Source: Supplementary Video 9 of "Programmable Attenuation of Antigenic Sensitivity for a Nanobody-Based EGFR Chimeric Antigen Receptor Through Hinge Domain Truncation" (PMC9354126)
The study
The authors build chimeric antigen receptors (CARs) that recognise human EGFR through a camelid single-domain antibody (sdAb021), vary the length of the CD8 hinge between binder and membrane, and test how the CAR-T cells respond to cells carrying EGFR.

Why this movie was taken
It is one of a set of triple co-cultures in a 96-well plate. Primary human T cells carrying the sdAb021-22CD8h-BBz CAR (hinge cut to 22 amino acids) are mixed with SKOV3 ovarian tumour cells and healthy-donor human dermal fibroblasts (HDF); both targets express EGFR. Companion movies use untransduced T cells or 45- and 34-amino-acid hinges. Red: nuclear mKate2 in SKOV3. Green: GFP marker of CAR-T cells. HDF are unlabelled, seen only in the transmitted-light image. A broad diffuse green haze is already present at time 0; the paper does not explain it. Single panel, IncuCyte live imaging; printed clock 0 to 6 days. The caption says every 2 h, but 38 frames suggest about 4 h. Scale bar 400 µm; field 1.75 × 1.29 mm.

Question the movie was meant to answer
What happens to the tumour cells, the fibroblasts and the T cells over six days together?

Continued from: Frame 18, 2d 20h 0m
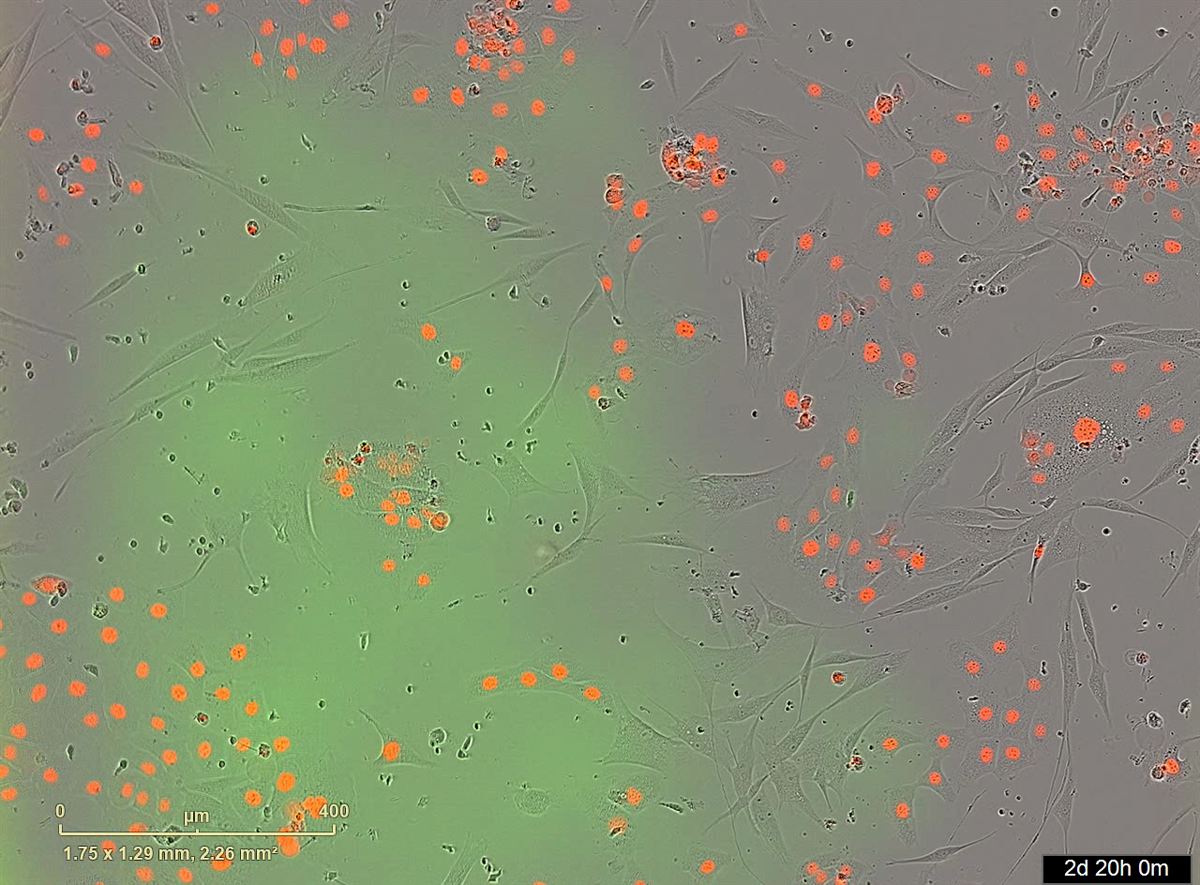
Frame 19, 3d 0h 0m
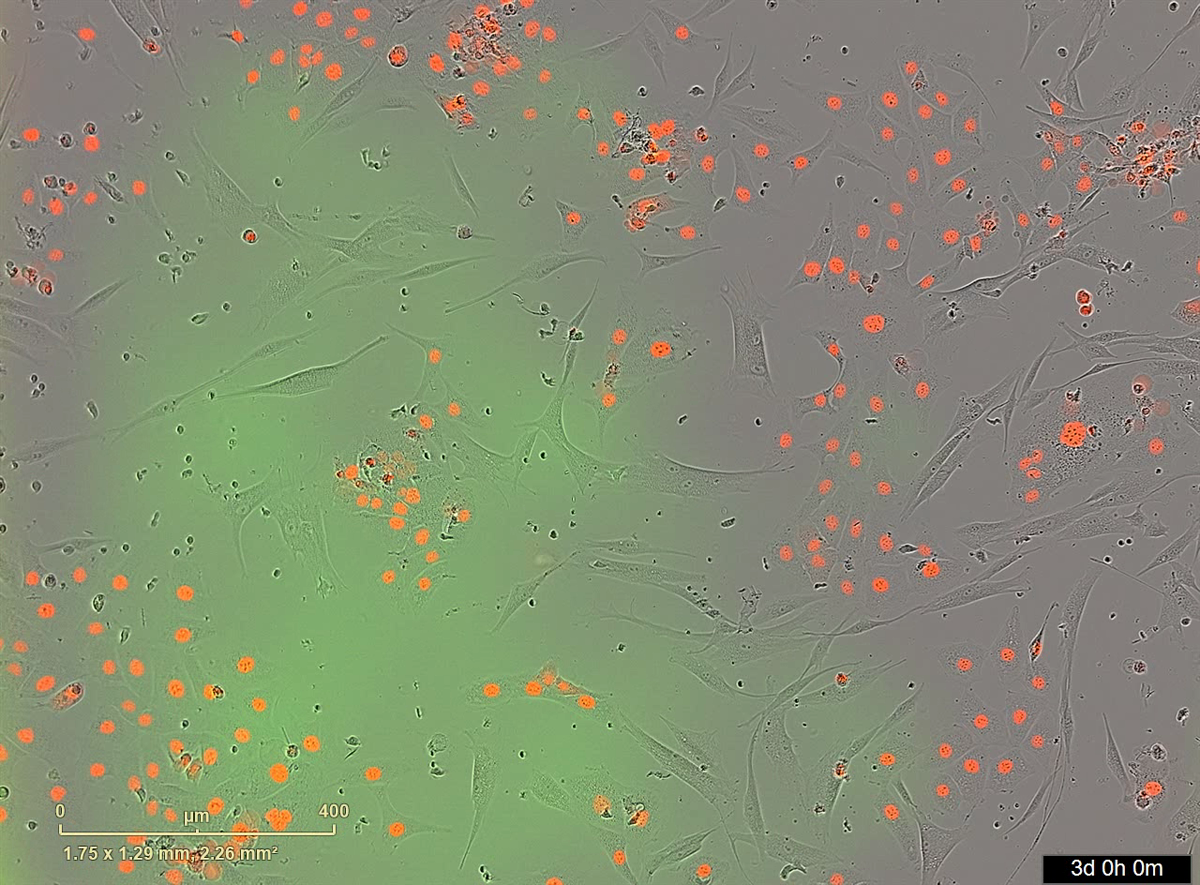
Tumour-cell death is reaching more of the well, but division almost exactly balances it: intact SKOV3 nuclei have stayed near 170 for the last 8 hours after two and a half days of steady growth. Beside the giant cell, pale mKate2-tinged balloons and condensed bodies now lie where several intact nuclei had been, consistent with membrane failure. The upper-right island has contracted further into fragments, while dark bodies gather among fading nuclei in the left-central island. Shrunken cells also appear within the lower-left population, no longer uniformly flat. Such scattered foci fit individual T-cell encounters, perhaps with cytokine help, but no attack is resolved.

The upper-centre knot has partly loosened into separate nuclei beside a dark cluster, so some of its cells had survived. In the right-central group, the two rounded bodies are gone and two flat nuclei lie nearby, which fits a completed division at least as well as detachment of a corpse. The four small nuclei beside the giant cell are now smooth and intact.

The lower-right group stays largely intact, and unlabelled fibroblasts remain long and spread, even beside dying tumour cells.

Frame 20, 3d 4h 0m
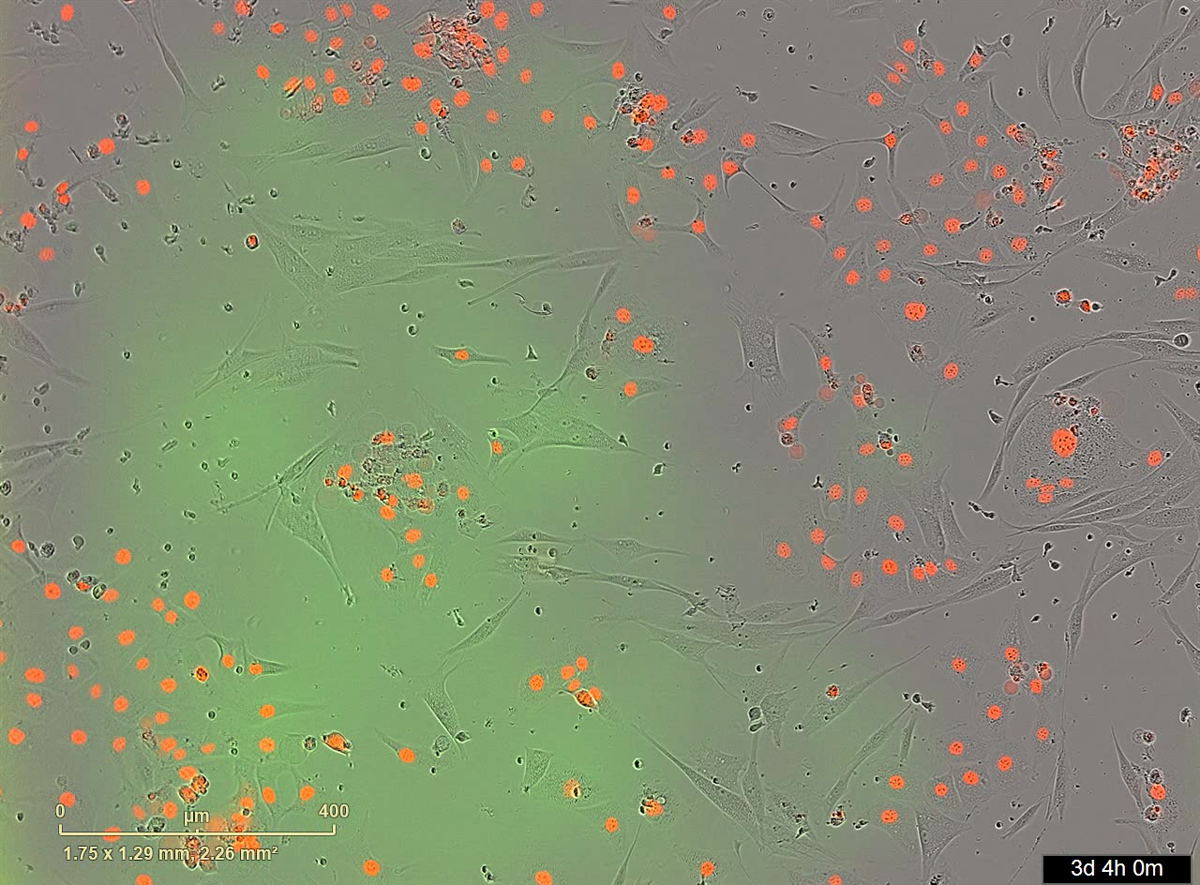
Tumour-cell death now breaks out at several points inside SKOV3 groups that were largely flat four hours ago, just as the population reaches its peak of roughly 180 intact nuclei. In the right-central group, at least three sites acquire a condensed, mKate2-containing body with pale, mKate2-tinged balloons, while the nuclei next to them stay intact. That fits rapid contraction and nuclear breakdown, then membrane swelling that lets the reporter leak out. Small dark bodies ring another fragment between two healthy-looking nuclei; T cells working cell to cell would give this pattern, but apoptotic bodies would look alike. The lower-right group, almost intact until now, has its own ballooning cluster, so the last spared region is being reached.

Some upper tumour cells have narrowed to star shapes with thin tethers, perhaps from stress or loosening adhesion, though migration could do the same. Many lower-left cells survive.

The four daughter nuclei beside the giant cell stay close together at its edge, overlapping its spread outline, while its single large nucleus stays whole. Fibroblasts remain spread and elongated.

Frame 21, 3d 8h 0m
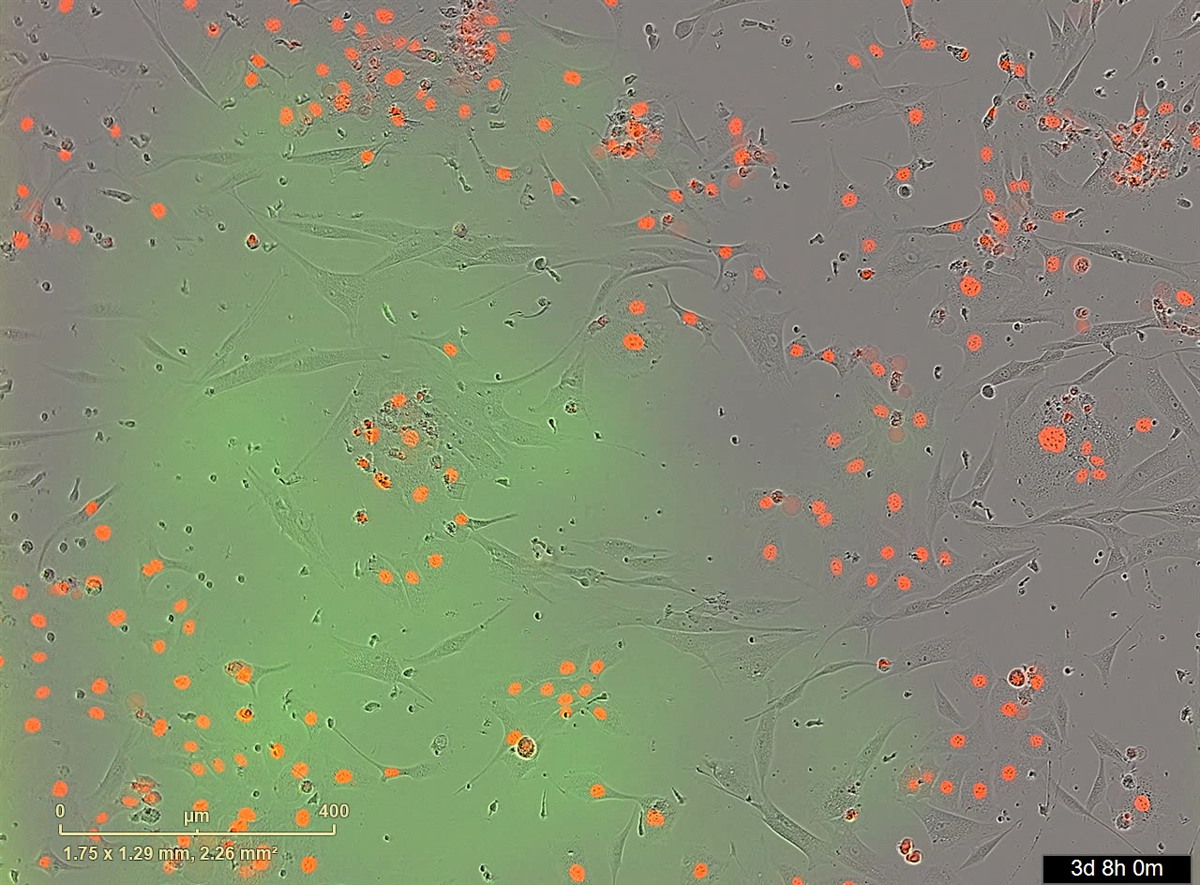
The upper-right SKOV3 sheet is breaking apart, the largest loss of cell contact so far, and the tumour population has begun to shrink. Of about twenty flat, mKate2-positive cells, roughly fifteen remain. Many have narrowed into isolated star or spindle shapes, while others have gathered beside fragments and pale balloons. The oversized-nucleus cell below has shifted toward that cluster, so the gap probably reflects retraction and migration as well as death. Damage to neighbours could weaken junctions and adhesions; T-cell cytokines might contribute.

One star-shaped survivor has small bodies touching it, possibly T cells, but no attack is resolved. In the right-central group, the fragment between two nuclei now has a pale mKate2 balloon, consistent with delayed membrane failure; both neighbours survive, so death remains cell by cell.

The lower-centre group goes from five flat nuclei and one rounding cell to eight flat ones in four hours, probably by division with some cells moving in, and the lower-left population persists. Escape from killing is therefore still local. Unlabelled fibroblasts remain spread around the thinning tumour sheet.

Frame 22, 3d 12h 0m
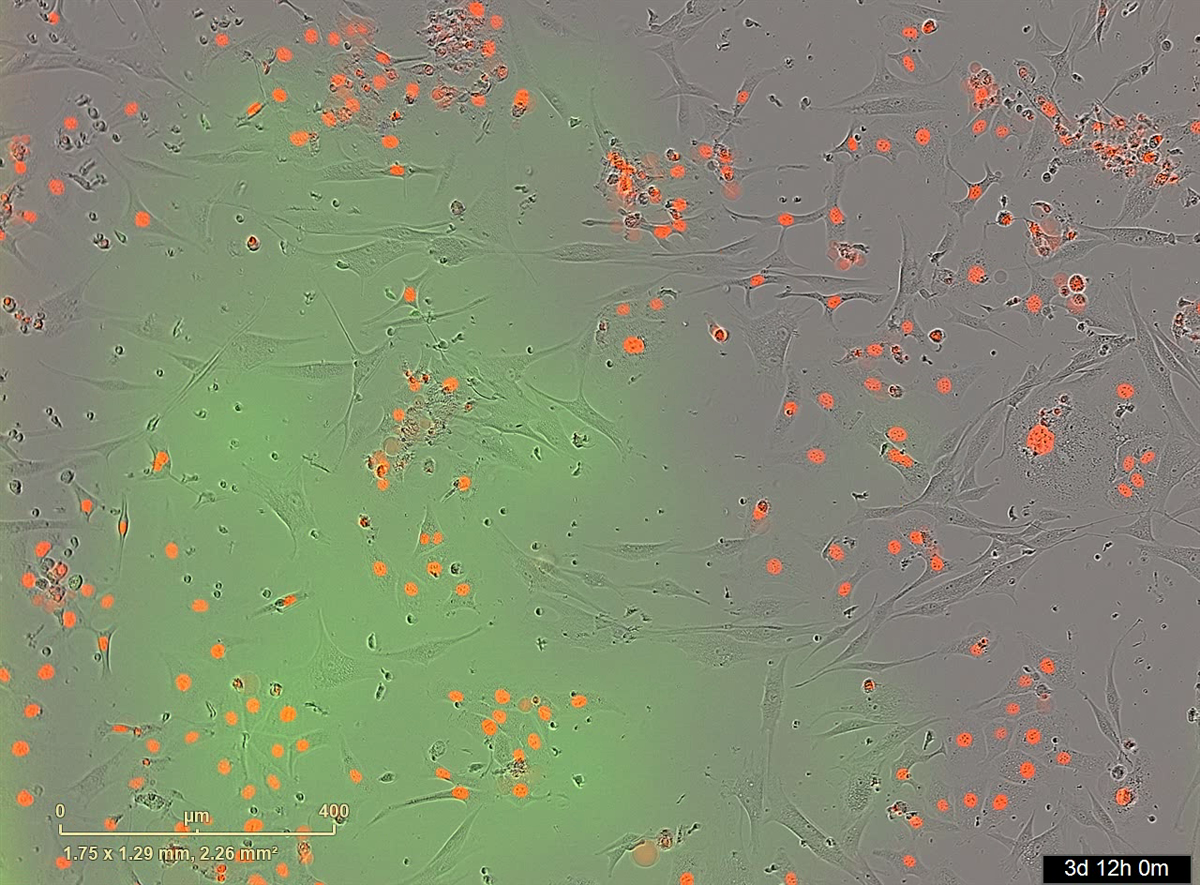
SKOV3 losses now exceed divisions, and death reaches single, separated tumour cells as well as crowded islands. Between the upper islands, a condensed mKate2 body with a cluster of pale balloons has appeared where flat cells lay. Nearby, a star-shaped cell has probably collapsed into a round, bright-rimmed remnant, suggesting that earlier narrowing can precede death, although several other narrow cells persist. The left-central island is breaking into debris, and the upper-left knot has lost much of its mKate2 while dark bodies remain. Small bodies gather near left-edge tumour cells, and one sits over a right-central nucleus. These could be T cells converging on targets, but apoptotic fragments still fit.

Division continues: the lower-right group rises from about ten nuclei to fourteen, some dim and close, after a rounded cell there disappears. Fibroblasts stay long and intact beside the dying cells.

The giant cell survives with its single large nucleus, while the four daughter nuclei beside it have moved off together as a compact group.

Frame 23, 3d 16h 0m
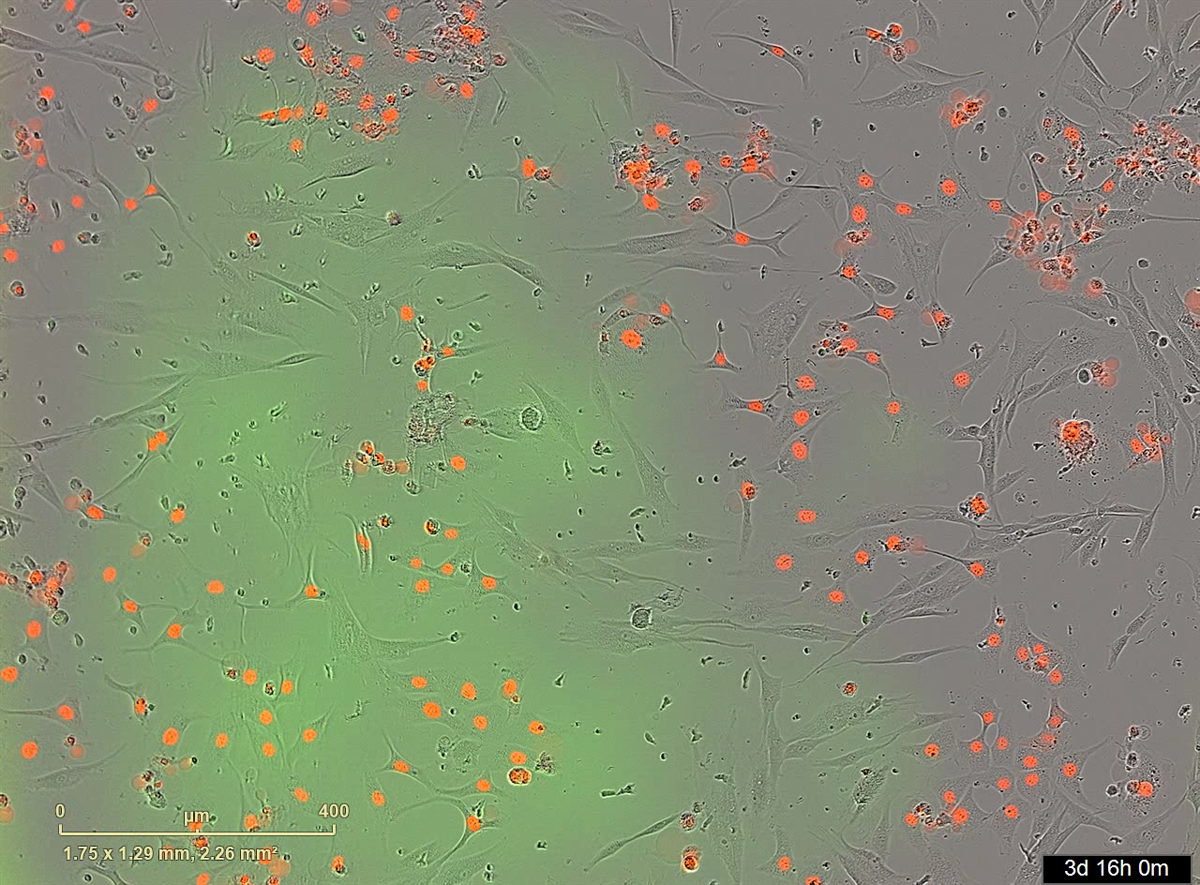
The giant SKOV3 cell, which had survived while its neighbours died, collapses within four hours. Its broad granular cytoplasm is now a knot of blebs around a smaller, dense mKate2 nucleus, with fragments strewn over its former footprint. That fits caspase-driven contraction tearing the cell off its adhesions. The group of four daughter nuclei beside it is condensing and ballooning at the same time, only one of them still smooth, and the single nucleus above, which had small bodies touching it in the previous hours, has probably become the nearby fragments and mKate2-tinged balloons. A smooth round cell touches those fragments and could be a T cell, but no attack is resolved. Such close, simultaneous deaths suggest local T-cell activity, though damage spreading between neighbours could contribute.

Pale balloons multiply in the upper-right sheet, so more membranes are failing there, while the left-central debris packs into a clump almost without mKate2. The lower-right group stays populous, although the field as a whole has lost about a fifth of its peak number of intact SKOV3 nuclei.

Fibroblasts beside the collapsed giant remain spread. Two large unlabelled cells elsewhere have rounded; if they are fibroblasts, division or injury could explain it.

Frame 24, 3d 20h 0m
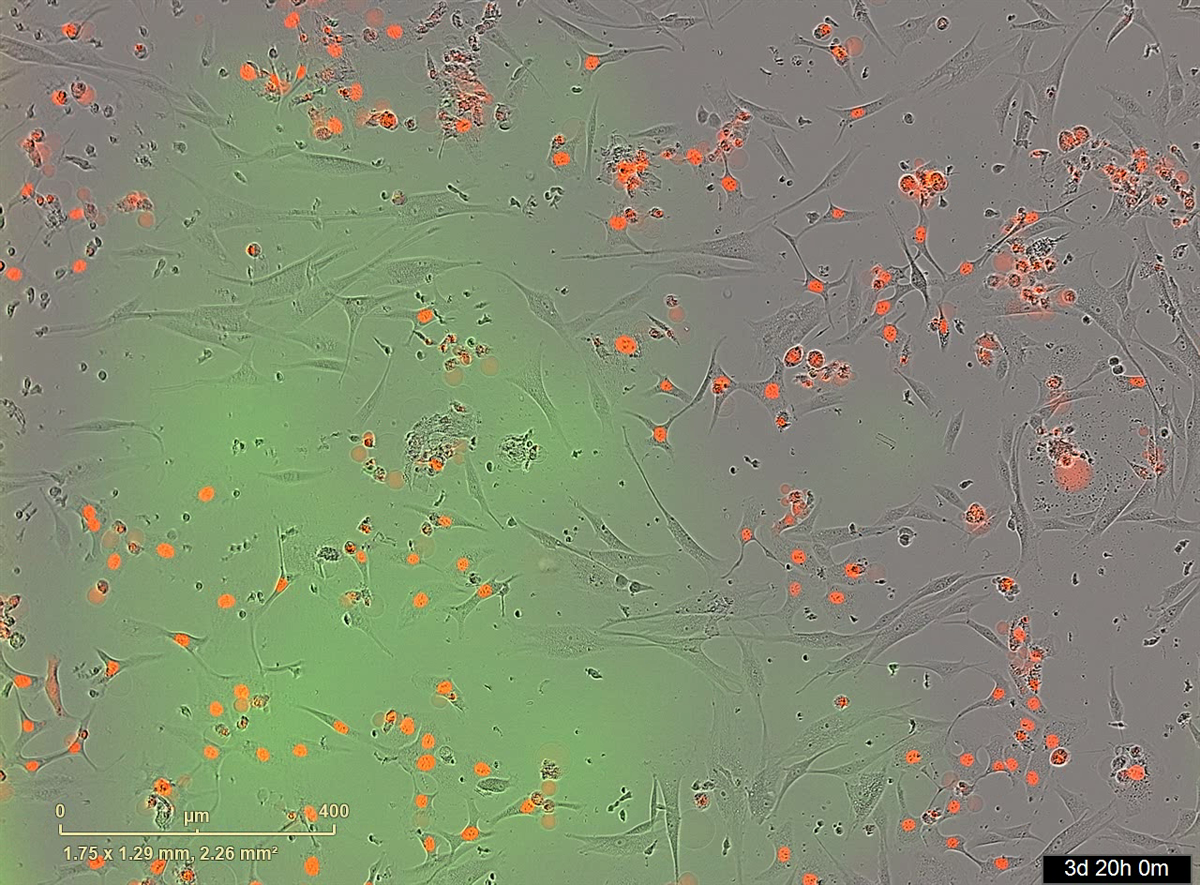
The SKOV3 population now falls at its steepest: about a quarter of the intact nuclei disappear in these four hours, across the upper, right-central and lower-centre groups together. The giant cell shows the sequence most clearly, passing from contraction to membrane failure. Its blebbed remnant carries a large, pale mKate2 balloon, with fine debris over its former footprint, so nuclear reporter is probably leaking through a torn nuclear envelope into a swollen bleb. Late, secondary necrosis after apoptosis fits; perforin damage would also fit.

In the right-central group, two rounded, speckled tumour cells and several fragments sit where flat neighbours bordered earlier debris, and the isolated flat cell beyond them is probably now the condensed, fragmented body nearby. Coarse mKate2 in these bodies favours dying over mitosis. Survivors here are mostly narrow or star-shaped, while the lower-right and lower-left groups still hold many nuclei. No T-cell attack is resolved.

Of the two rounded unlabelled cells, one is now a granular, blebbed clump, a possible fibroblast death, though a reporter-negative tumour cell could look alike. Near the other's position lie two small, rounded unlabelled bodies in contact, probably daughters of a fibroblast that had rounded to divide. Most fibroblasts remain long and spread, even around the giant's remains.

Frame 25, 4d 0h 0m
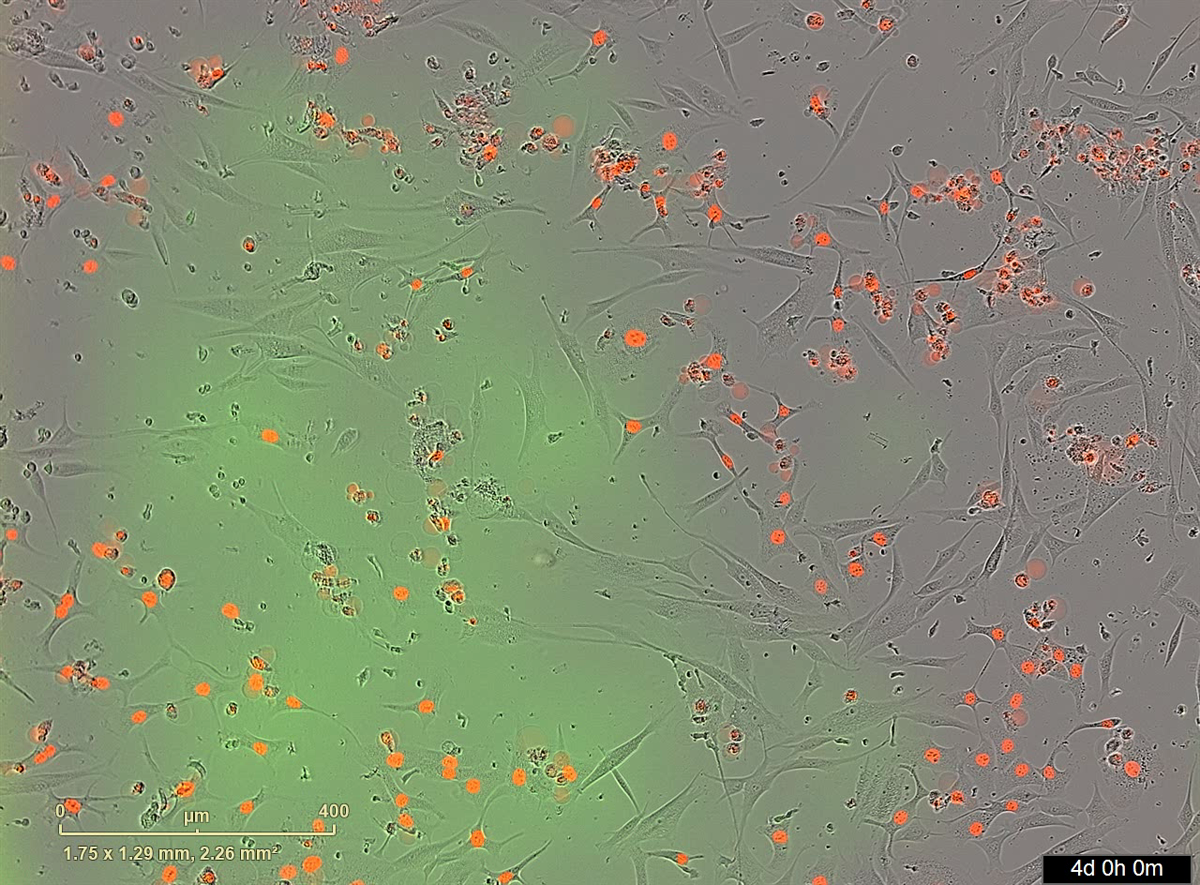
Rounded SKOV3 cells are now completing death: in the right-central group, the two speckled cells have become a cluster of mKate2-positive fragments with pale balloons, supporting dying over mitosis. The knot of bright-rimmed rounded cells above has likewise broken into many small bodies ringed by balloons. This order, rounding, then nuclear fragmentation, then membrane failure within about four hours, fits apoptosis followed by secondary necrosis. The giant cell's large balloon has given way to a fainter patch, probably because the bleb ruptured and its reporter dispersed.

Death also takes flat neighbours below that knot, while survivors there narrow or stretch. Small dark bodies, some elongated, touch several of these; one sits between two narrow tumour cells. Motile T cells could look like this, but no killing is resolved and GFP does not identify them.

The lower-right and lower-left groups still hold many intact nuclei, despite local fragments. Most fibroblasts remain long and spread, so loss still falls mainly on tumour cells.

